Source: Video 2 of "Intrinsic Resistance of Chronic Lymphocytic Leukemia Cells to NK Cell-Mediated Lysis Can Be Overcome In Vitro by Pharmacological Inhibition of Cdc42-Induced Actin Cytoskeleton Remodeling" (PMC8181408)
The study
The authors put human chronic lymphocytic leukemia (CLL) cells together with natural killer (NK) cells, which attack tumor cells through a contact zone called the immunological synapse. They ask what the actin cytoskeleton of the CLL cell does during the attack and whether it matters for the cell's fate.

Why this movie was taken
It is one of the live recordings of MEC-1 CLL cells with NK-92MI effector cells, mixed 1:1, with no inhibitor mentioned. MEC-1 cells stably express mEmerald-Lifeact, which labels actin filaments (green). NK cells are loaded with CellTracker Orange CMRA (red). SYTOX Blue in the medium (blue) is a viability dye that stains cells whose membrane has become permeable. Single panel, confocal, 37°C and 5% CO2; stacks of 4 slices, 2 µm apart, were taken every 4 min; whether a projection or one slice is shown is not stated. The printed clock runs from 0 to 56 min. No scale bar is visible in the frames seen.

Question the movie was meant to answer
How are actin and shape in the CLL cell arranged over time during contact with NK cells, and does its viability change?

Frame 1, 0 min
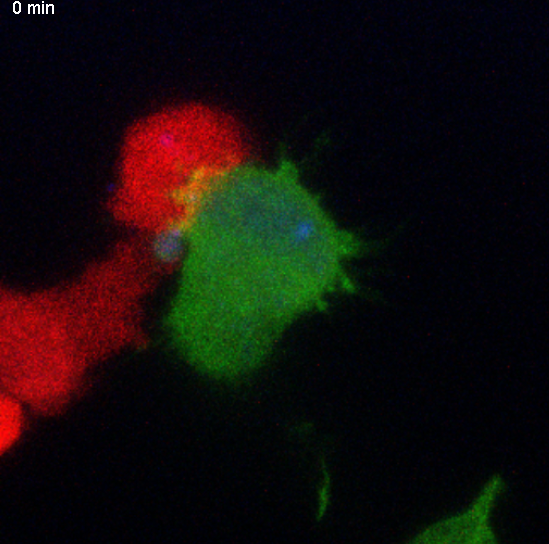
A natural killer cell is already attached to a CLL cell, and the movie asks whether the target's own actin influences the outcome. In NK killing generally, the effector adheres, reads activating and inhibitory ligands, polarizes its lytic granules to the synapse and releases perforin and granzymes; perforin pores and granzyme-driven apoptosis then kill the target. Target actin could counter this by reshaping the contact or changing what reaches the membrane. Lifeact reports only the CLL cell's filaments, so the NK cell's synaptic actin is invisible here.

The contact is established at clock 0, so its true age is unknown. The CLL cell pushes irregular, Lifeact-positive projections into the NK cell's margin. Lifeact there is somewhat stronger than along the free edge but no brighter than the cell interior, so this is not a dense actin band. Much of the remaining Lifeact is diffuse, probably including unbound probe. Away from the synapse the cell carries ruffles and fine filopodia-like processes, so its cortex is still organized. A second NK cell extends toward it.

SYTOX is faint over one rounded side of the target, possibly the nucleus, with a grainy spread beyond it and one small brighter spot. This falls short of the strong nuclear staining expected of a fully permeable cell; slight early leakage or background are both possible. The NK cell carries a small SYTOX spot too, so such spots need not mark damage to the target. The SYTOX-positive body beside the contact may be debris or a shed fragment.

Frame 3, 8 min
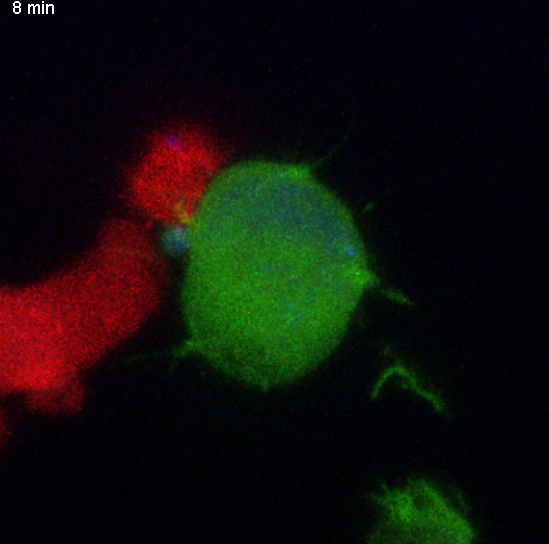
The CLL cell extends and then withdraws a broad actin-driven protrusion while its contact with the first NK cell appears to shrink. By clock 4 min it has elongated away from the synapse into a ruffled, Lifeact-rich lamella, probably built by branched-actin assembly. By 8 min the lamella is gone and the body is smooth and rounded, with a few tapered processes that are probably retraction fibres. Higher actomyosin tension or lost adhesion could cause this; ordinary motility and an early response to attack both remain possible.

At the synapse, the projections into the NK cell dwindle to one small Lifeact focus, so actin is not accumulating there. The NK cell's profile falls to about half, which suggests partial disengagement, although movement out of the imaged plane could equally produce it. The second NK cell's front now lies beside this contact, without clear attachment.

SYTOX stays faint over one side of the cell, so rounding has occurred without overt membrane failure. Two small bright spots lie near the cell edge at 4 min and one at 8 min. A number that changes this quickly favours small mobile bodies, or bodies crossing the imaged depth, over fixed nuclear staining.

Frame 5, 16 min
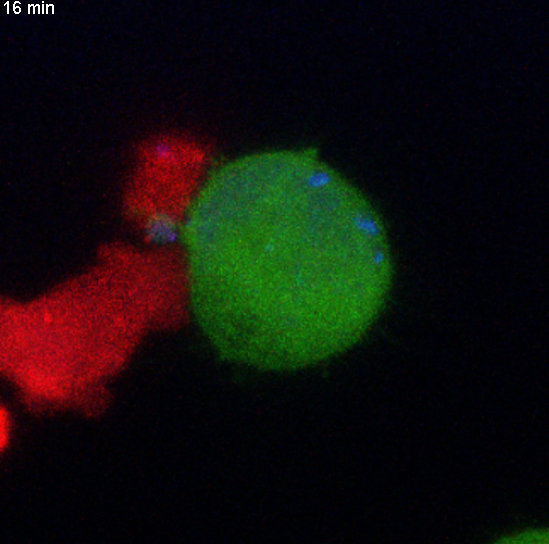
The CLL cell is now engaged by two NK cells and meets the second without building an actin barrier. That NK cell's front reaches the target by 12 min and lies broadly against it by 16 min, yet Lifeact forms no dense band there. At the first synapse, thin Lifeact strands still cross the NK cell at 12 min, but little remains by 16 min beyond a small bulge between the effectors. The first NK cell stays attached, and its profile enlarges and then shrinks again, so the earlier suggestion of disengagement is weakened.

The CLL cell loses nearly all its filopodia-like processes and becomes rounder, consistent with actin disassembly or cortical contraction, although a focal shift could hide some processes.

SYTOX foci increase from one to three and enlarge along the side away from the NK cells, making a single mobile body insufficient. Local chromatin staining or dye in vesicles are possible. Bulk nuclear SYTOX remains faint, so frank permeabilization is not evident.

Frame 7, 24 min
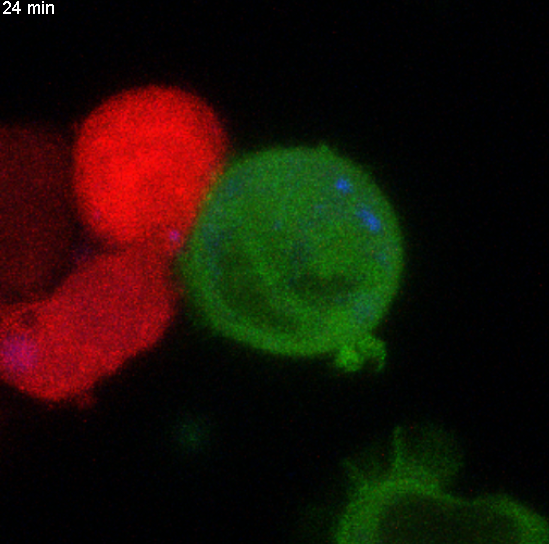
The CLL cell can still build actin protrusions while under attack, but it is not building a barrier at the synapse. At 20 min it puts out fine Lifeact-positive processes and a ruffle, mostly away from the effectors. By 24 min only a knot of ruffles or small blebs remains. This corrects the earlier suggestion of lasting actin disassembly: the loss of processes was reversible or partly focal.

The first NK cell lies broadly against the target at 24 min, but its profile doubles in the same interval as the imaging settings or depth change, so this is not evidence that the contact grew. Attachment persists; the second NK cell's contact looks narrower. Lifeact between the effectors brightens briefly at 20 min, then leaves only a thin, weak rim at the first NK contact. The target's interior shows Lifeact-poor lobes, perhaps the nucleus or organelles. They need not be new, because a matching SYTOX-poor area was already present at 20 min and the changed view could have exposed them. A neighbouring CLL cell without visible NK contact shows a much sharper actin cortex.

A free sphere carrying diffuse Lifeact and some SYTOX lies near the target at 20 min and is barely visible at 24 min; it may be a shed bleb or debris of unknown origin. The target's SYTOX foci do not keep multiplying. Its weak remaining SYTOX is grainy, lies toward the edge and largely spares the Lifeact-poor lobes, so if these are nuclear, the nucleus is not yet staining.

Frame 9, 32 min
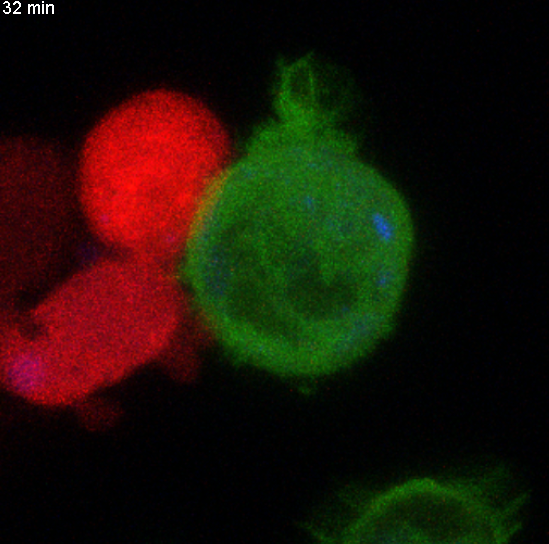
The CLL cell is moving its actin-driven protrusion around its own periphery, still without walling off the killers. The knot of ruffles on its far side is gone by 28 min, when a small ruffle rises beside the first NK contact. By 32 min, a broad, folded lamella with filament-rich ribs stands there, probably built by branched-actin assembly. The neighbouring CLL cell, with no visible NK contact, also rounds and re-extends fans, so this cycling may be ordinary motility rather than a response to attack.

The first NK cell's contact shows a wider Lifeact–CMRA overlap at 32 min, but Lifeact there only matches the cell interior. This suggests closely apposed or tilted membranes more than a dense actin band. The second NK cell extends a thin lobe along the target, renewing its contact.

The Lifeact-poor interior lobes persist in the same arrangement, favouring real cytoplasmic or nuclear structure. SYTOX stays low inside them, about a third of the grainy signal elsewhere in the cell, so the target remains largely impermeable despite prolonged engagement. One of the two bright SYTOX foci is gone by 28 min, while the other dims and then recovers by 32 min, more like small bodies that move or shift in focus than accumulating nuclear stain.

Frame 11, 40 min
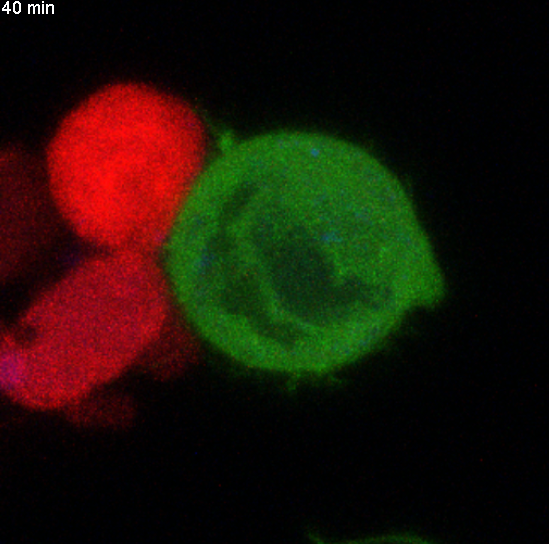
The CLL cell enlarges and shows the first hint of a leaking membrane while its cortex is still dynamic. Its rounded profile is about a third larger at 40 min than at 24 min, whereas the attached first NK cell keeps its size. Osmotic swelling through membrane lesions would fit; flattening or spreading remains possible, because volume is not visible in one view. The ribbed lamella beside the first NK cell is gone by 36 min, when a forked, Lifeact-positive process stands on another margin. By 40 min that too has shortened, and the body bulges into a blunt wedge facing away from the killers. Lifeact there is no brighter than in the cytoplasm, so it may be a pressure-driven protrusion or the base of a ruffle.

Both NK cells stay attached. At the first synapse, the Lifeact–CMRA overlap thins and then nearly vanishes, supporting the tilted-membrane reading and leaving no actin barrier.

The Lifeact-poor interior sharpens into a lobed region with curved bands, probably a folded nucleus or organelles. SYTOX inside it is low at 36 min but roughly doubles by 40 min, becoming diffuse, while SYTOX signal in the NK cells stays constant. This suggests that dye has begun to enter, although the level is far below frank permeabilization and a focal shift could contribute. The brightest SYTOX focus is strong at 36 min but gone by 40, which argues against fixed chromatin staining, unless it left the imaged plane.

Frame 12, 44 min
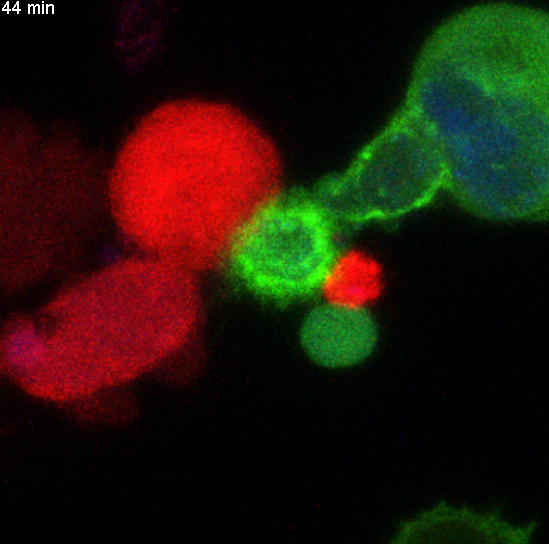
The CLL cell appears to have broken its long stalemate and begun to die: within one 4-min interval its rounded body is replaced by a chain of compartments. A small, actin-rich portion stays on the first NK cell, an actin-edged neck runs from it, and a large rounded body now lies away from the killers. SYTOX fills lobed, Lifeact-poor regions in that body, resembling the earlier probable nucleus. They stain nearly five times as strongly as the lobes did at 40 min and now exceed the surrounding cytoplasm, so membrane integrity has probably failed.

Lifeact forms a bright ring around the attached portion, including the NK contact, the first strong enrichment there. The ring was absent at 40 min, when SYTOX in the lobes had already begun to rise slightly. Actin accumulation therefore probably followed the first leakage, although its order relative to overt permeabilization is unresolved. Contractile collapse or pinching-off would explain it better than a timely barrier. The smooth, diffusely labelled sphere nearby is probably a shed bleb; the CMRA-positive body may be an NK fragment.

The second NK cell has lost visible contact. The jump is too large to trace fully, so an incoming CLL cell could contribute some pieces.

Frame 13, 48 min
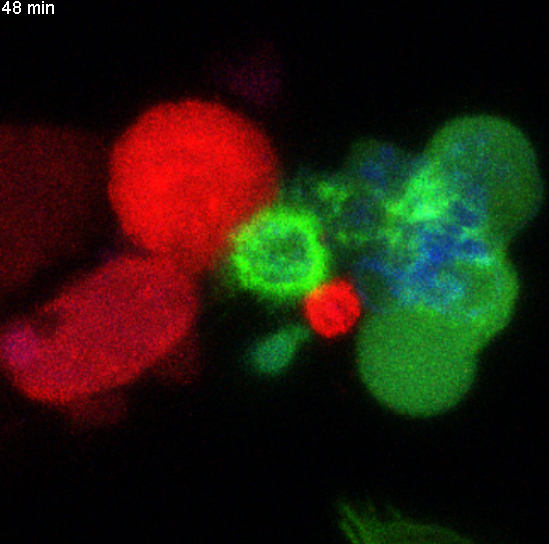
The CLL cell is now coming apart in a pattern that resembles apoptotic blebbing. Its large body and actin-edged neck have given way to a cluster of big, smooth lobes around a disordered core, which lies closer to the first NK cell than the body did at 44 min; probably the remains contracted or were drawn back along the neck, unless the large body was another cell. The lobes carry diffuse Lifeact with no clear cortex, as expected where membrane detaches from its actin and cytoplasmic pressure inflates it. Lifeact collects instead in clumps within the core, probably collapsed cortex. In apoptotic fibroblasts, caspase-cleaved ROCK1 drives such contraction and blebbing (PMC8087448), but no marker here tests that.

SYTOX in the core has grown brighter and more extensive. Besides irregular patches it outlines two hollow, rounded compartments, which could be chromatin pushed to the edge of breaking-up nuclear lobes or stained debris around vesicles. Either way, the case for lost membrane integrity is stronger. The lobes still retain diffuse probe, so wholesale lysis has not occurred.

The portion on the first NK cell keeps its bright ring with little SYTOX inside. Actin surrounds it on all sides, so this is better read as a sealed, contracted fragment, or possibly a separate small cell, than as a synaptic barrier. The first NK cell stays attached, while the CMRA-positive body rounds up against the debris.

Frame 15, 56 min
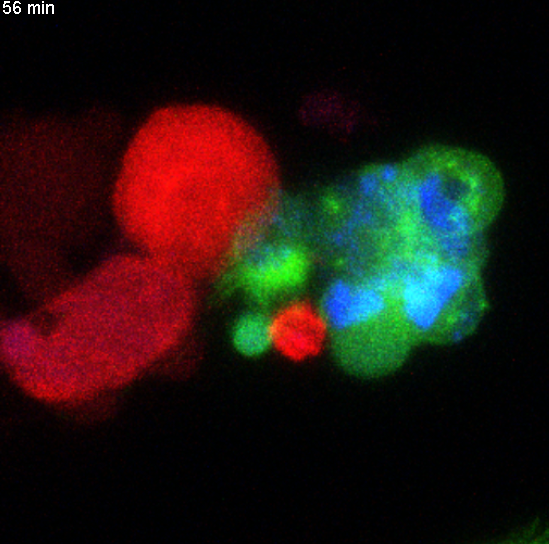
The CLL cell's death now looks irreversible: its membrane barrier is failing and its DNA gathers into dense fragments. The hollow SYTOX outlines and patches seen at 48 min have become two compact masses by 52 min, and these brighten further, with smaller separate fragments, by 56 min. This is expected if dye keeps entering and binding condensing chromatin. It strongly supports nuclear fragmentation and late apoptosis or secondary necrosis, though no caspase or granzyme marker tests the route.

The big lobes shrink over the same interval, probably because leaking membranes can no longer hold pressure. They keep diffuse Lifeact, so contents have not escaped wholesale. Actin clumps in the core blur, suggesting that the collapsed cortex is disassembling. By 56 min, however, one lobe contains a Lifeact-edged compartment and another has a thin bright rim, so some actin still redistributes or reassembles.

On the fragment at the NK cell, the Lifeact ring thins on its NK-facing side by 52 min and becomes a compact clump by 56 min, with faint SYTOX along one side. This weakens the sealed-fragment reading, although focus may contribute. The ring was therefore transient, and the NK cell remains closely apposed. A sustained actin barrier never appeared before death in this cell.

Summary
The NK cell holds its CLL target at a synapse, through which NK cells generally deliver perforin and granzymes; neither is labelled here. The target's actin could alter that attack. Contact already exists at 0 min, with CLL projections at the NK margin but no dense Lifeact band. A second NK cell joins by 12–16 min. Until 40 min the CLL cell repeatedly rounds and extends ruffles, processes and a ribbed lamella (32 min), mostly away from its killers. A neighbouring CLL cell without visible NK contact also cycles its shape, so this may be ordinary motility. From 24 to 36 min SYTOX is grainy and largely spares the Lifeact-poor, probably nuclear lobes. By 40 min the target's profile is about a third larger than at 24 min, while the first NK cell's is unchanged, and SYTOX in the lobes has roughly doubled: a first hint of leakage.

Between 40 and 44 min the target apparently collapses into compartments, with SYTOX filling a probable nucleus and a bright Lifeact ring around an NK-attached portion. Large, cortex-poor blebs and hollow SYTOX outlines follow at 48 min, and compact SYTOX masses by 52 min that brighten to 56 min. This resembles apoptosis progressing to secondary necrosis, probably NK-induced.

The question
The movie answers partly. Actin remains dynamic and mainly non-synaptic during 40 min of contact (0, 16 and 32 min): projections enter the NK margin at 0 min, but Lifeact at the contact never clearly exceeds that in the cell interior. Strong enrichment appears only at 44 min, as part of a ring around the attached portion, and fades by 56 min. In the companion recording (Video 1), a target with dense, lasting Lifeact flanking its NK contact shows no SYTOX rise comparable to this cell's through 56 min, so a barrier would have been detectable and the contrast is suggestive. Viability clearly changes: slight dye entry is likely by 40 min, membrane integrity is probably lost by 44 min and convincingly by 52–56 min. The ring therefore probably follows the first leakage, though the 4-min interval hides its order relative to overt failure, and an incoming cell may contribute pieces. One cell in each recording, without perturbation, cannot show whether lacking a synaptic actin barrier caused death. The imaging settings or depth apparently change between 20 and 24 min, so sizes and intensities cannot be compared across that step.

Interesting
Target enlargement and faint nuclear SYTOX precede collapse by one frame. Small membrane lesions admitting water and dye could explain both, but flattening or focus could too; confidence is moderate for dye entry and low for swelling. In other targets attacked by T cells, perforin damage can be sublethal and accumulate over successive hits (PMC8410835). Full volume stacks, a calcium sensor and perforin-deficient NK cells would test this.

Small SYTOX foci vary in number from 4 min, reach three by 16 min, and the brightest is gone by 40 min. The NK cells carry similar spots, so these are probably endosomes or debris rather than wounds; confidence is low, and an endocytic tracer would help.

The Lifeact ring accompanies collapse, and blebs at first lack a clear cortex. Actomyosin contraction could be separating a fragment and detaching membrane, as caspase-cleaved ROCK1 does in apoptotic fibroblasts (PMC8087448); confidence is moderate for contraction and low for separation. A caspase reporter, ROCK or caspase inhibitors, and imaging every few seconds would test it.

The first NK cell stays against the remains until 56 min, and a small CMRA-positive body appears among them at 44 min. The NK cell may not yet have received a release signal, and the body may be an NK fragment. Attachment is clear, but both interpretations are guesses; longer imaging, caspase inhibition and an NK membrane label would help.

